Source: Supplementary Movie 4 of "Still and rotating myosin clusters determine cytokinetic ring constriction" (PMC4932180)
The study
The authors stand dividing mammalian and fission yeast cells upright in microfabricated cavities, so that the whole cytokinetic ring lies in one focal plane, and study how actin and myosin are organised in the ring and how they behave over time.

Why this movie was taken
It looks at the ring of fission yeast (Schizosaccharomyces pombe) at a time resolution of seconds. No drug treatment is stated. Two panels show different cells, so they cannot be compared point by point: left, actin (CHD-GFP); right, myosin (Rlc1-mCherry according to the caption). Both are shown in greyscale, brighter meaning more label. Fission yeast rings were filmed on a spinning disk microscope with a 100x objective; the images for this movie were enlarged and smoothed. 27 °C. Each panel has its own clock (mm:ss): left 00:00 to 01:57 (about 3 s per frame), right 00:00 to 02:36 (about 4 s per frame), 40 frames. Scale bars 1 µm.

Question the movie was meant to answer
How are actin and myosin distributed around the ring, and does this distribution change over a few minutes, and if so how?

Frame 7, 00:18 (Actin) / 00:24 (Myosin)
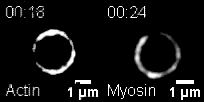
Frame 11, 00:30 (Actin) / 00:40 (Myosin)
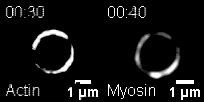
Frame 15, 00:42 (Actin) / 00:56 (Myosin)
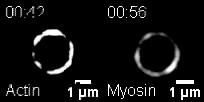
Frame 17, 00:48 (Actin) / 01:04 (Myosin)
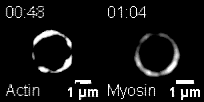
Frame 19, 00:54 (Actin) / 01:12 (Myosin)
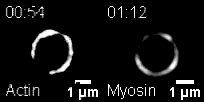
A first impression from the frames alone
Actin bundles that compact and become isolated tend to vanish within seconds. Seen: at several sites, actin gathers into a short thick cluster that becomes separated or joined only by a thin link, and within about 3-9 s it is faint or gone, often with no neighbour advancing by a matching amount. The notes treat these as separate losses, but together they suggest a rule: compaction precedes loss. Inference: crowding or motor compression may trigger severing, buckling or unbundling, so each local contraction ends in its own disassembly. This would give the ring a built-in limit on clumping. Counterexamples exist: the block at lower right at 15 s spreads into an arc by 18 s, and the compact patch at 105 s separates and lengthens by 108-111 s.

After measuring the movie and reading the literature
Small actin clusters fade quickly; compaction not shown responsible
In one yeast division ring, 13 of 54 sightings of short actin clusters lost more than half their signal within 3 seconds, but dense or isolated clusters were lost about as often as thin or linked ones, and only 5 to 7 clusters were seen to compact, too few to show that compaction makes them vanish.

The first reader proposed that actin in the fission yeast ring compacts, becomes isolated and then vanishes. Two limits come first. The cause cannot be tested: there are no raw data, z-stacks, patch marker or mutants. And one untreated cell yields only 5-7 compacting segments per threshold, so a weak rule could be missed.

The fading is real. All five listed clusters fade or go dark. The right one grows for about 15 s and is gone in one frame, without a full gain by its neighbours. But the left and lower-left ones return, wholly or partly, within 3-6 s, and the lower-right one fades as the next sector grows, as sliding would give.

The rule does not follow. Of 54 sightings of short clusters, 13 lost more than half their signal in 3 s. Dense and thin ones did so about equally (6/27, 7/27), as did isolated and linked ones (8/31, 5/23). Compacting segments were lost in 2/6 cases against 10/42 for the rest, and in 0/6 after 9 s.

Several results lean the other way. Abrupt losses outnumber abrupt gains, 13 to 6. Dense loss at 3 s exceeds surrogates (p 0.01-0.05, uncorrected), and its forward-backward difference lies at the edge of both the null range and the range for an implanted rule. At the highest threshold compacting segments were lost 3/5 against 6/52. In the latrunculin movie compacting segments were lost slightly more often at 3 s, and dense loss exceeded its time reverse at one of three thresholds; at 9 s no forward excess remained. Signal there falls somewhat faster than it rises. That is one drug-treated cell whose ring is disassembling, not a repeat.

In this panel 42% of ring positions are saturated and 13% black. Density and faint links are therefore poorly readable, and a fading region would end as an isolated block; that last step is inference.

The best explanation is turnover and sliding of short-lived clusters. The paper already plots this: lifetime 16.4 s, travel 0.72 um. Endocytic patches may account for some events: they last as long, assemble at the cell equator, and the right cluster moves inward before loss, though it is the only clear case of five. Focus loss remains possible. Turnover as a limit on clumping is published, with myosin turnover as the cause. What is left is a possible faster loss than gain in short clusters, untested in other untreated cells.

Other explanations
Probabilities are for a contribution to at least some events, so they overlap.
1. Endocytic actin patches (about 30%). For: patch lifetime about 18-20 s; patches assemble at the cell equator during ring maturation; punctate actin around the ring in Movie 3; the right cluster's inner edge moves inward, 16.1 to 13.2 px, before loss. Against: 1 of 5 listed clusters clearly moves inward, a second weakly; no patch marker.
2. Loss of focus (about 20%). For: single plane, one-frame loss with return. Against: whole-ring total does not collapse; LatA skew survives removal of jump frames. Not testable without z-stacks.
3. Compaction-triggered severing or unbundling (about 10%). For: dense-loss excess at 3 s; 3/5 vs 6/52 at one threshold; a small 3 s excess in Movie 9. Against: 2/6 vs 10/42 at the main threshold, 0/6 at 9 s; no forward excess at 9 s in Movie 9. Mechanism untested.
4. Bundle expulsion (about 3%). Known in fission yeasts; no bundle is seen projecting here.

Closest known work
Nearest: PMC4932180 (source; opened). Same clusters, short lifetimes and motion already plotted. Left as new: only a possible faster loss than gain of short clusters, and a link to compaction that is not shown.
PMC9618044 (opened, passages): without turnover, myosin in ghost rings aggregates; concludes myosin turnover limits clumping. Same idea of a limit, different cause.
PMC5584170 (opened, passages): without actin polymerisation, ring components form about 1 um clusters; S. japonicus.
PMC5077295 (opened, passages): bundles expelled from curved rings; severing left open.
PMC6171965 (opened, passages): simulated asters; cites compression, bending and severing as a suggestion.
PMC4833314, PMC6977972 (opened, passages): division-site endocytic patches and their lifetimes.
PMC9477739 (abstract only): C. elegans cortical condensates grow, then disassemble.

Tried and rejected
- Repeated frames: none, differences 6.9-16.3.
- Bleaching: actin total rises, about 27 to 36-41.
- Myosin kymograph of a check invalid (scale bar in the fit); not used.
- A check statistics had wrap-around NaNs; replaced by checks. A check gave no output; rerun as a check.
- Focus jumps as the source of Movie 9 skew: skew remains after normalisation and without jump frames.
- Main-movie skew: -0.19 (interval -0.39 to -0.02) normalised, about 0.02 in the first half and -0.41 in the second; intervals include zero unnormalised. Too weak to rely on.
- My earlier wording that clusters appear 'almost as abruptly' and that Movie 9 shows 'no' link was too strong; corrected after a check.
- Actin against myosin: different cells, not comparable.

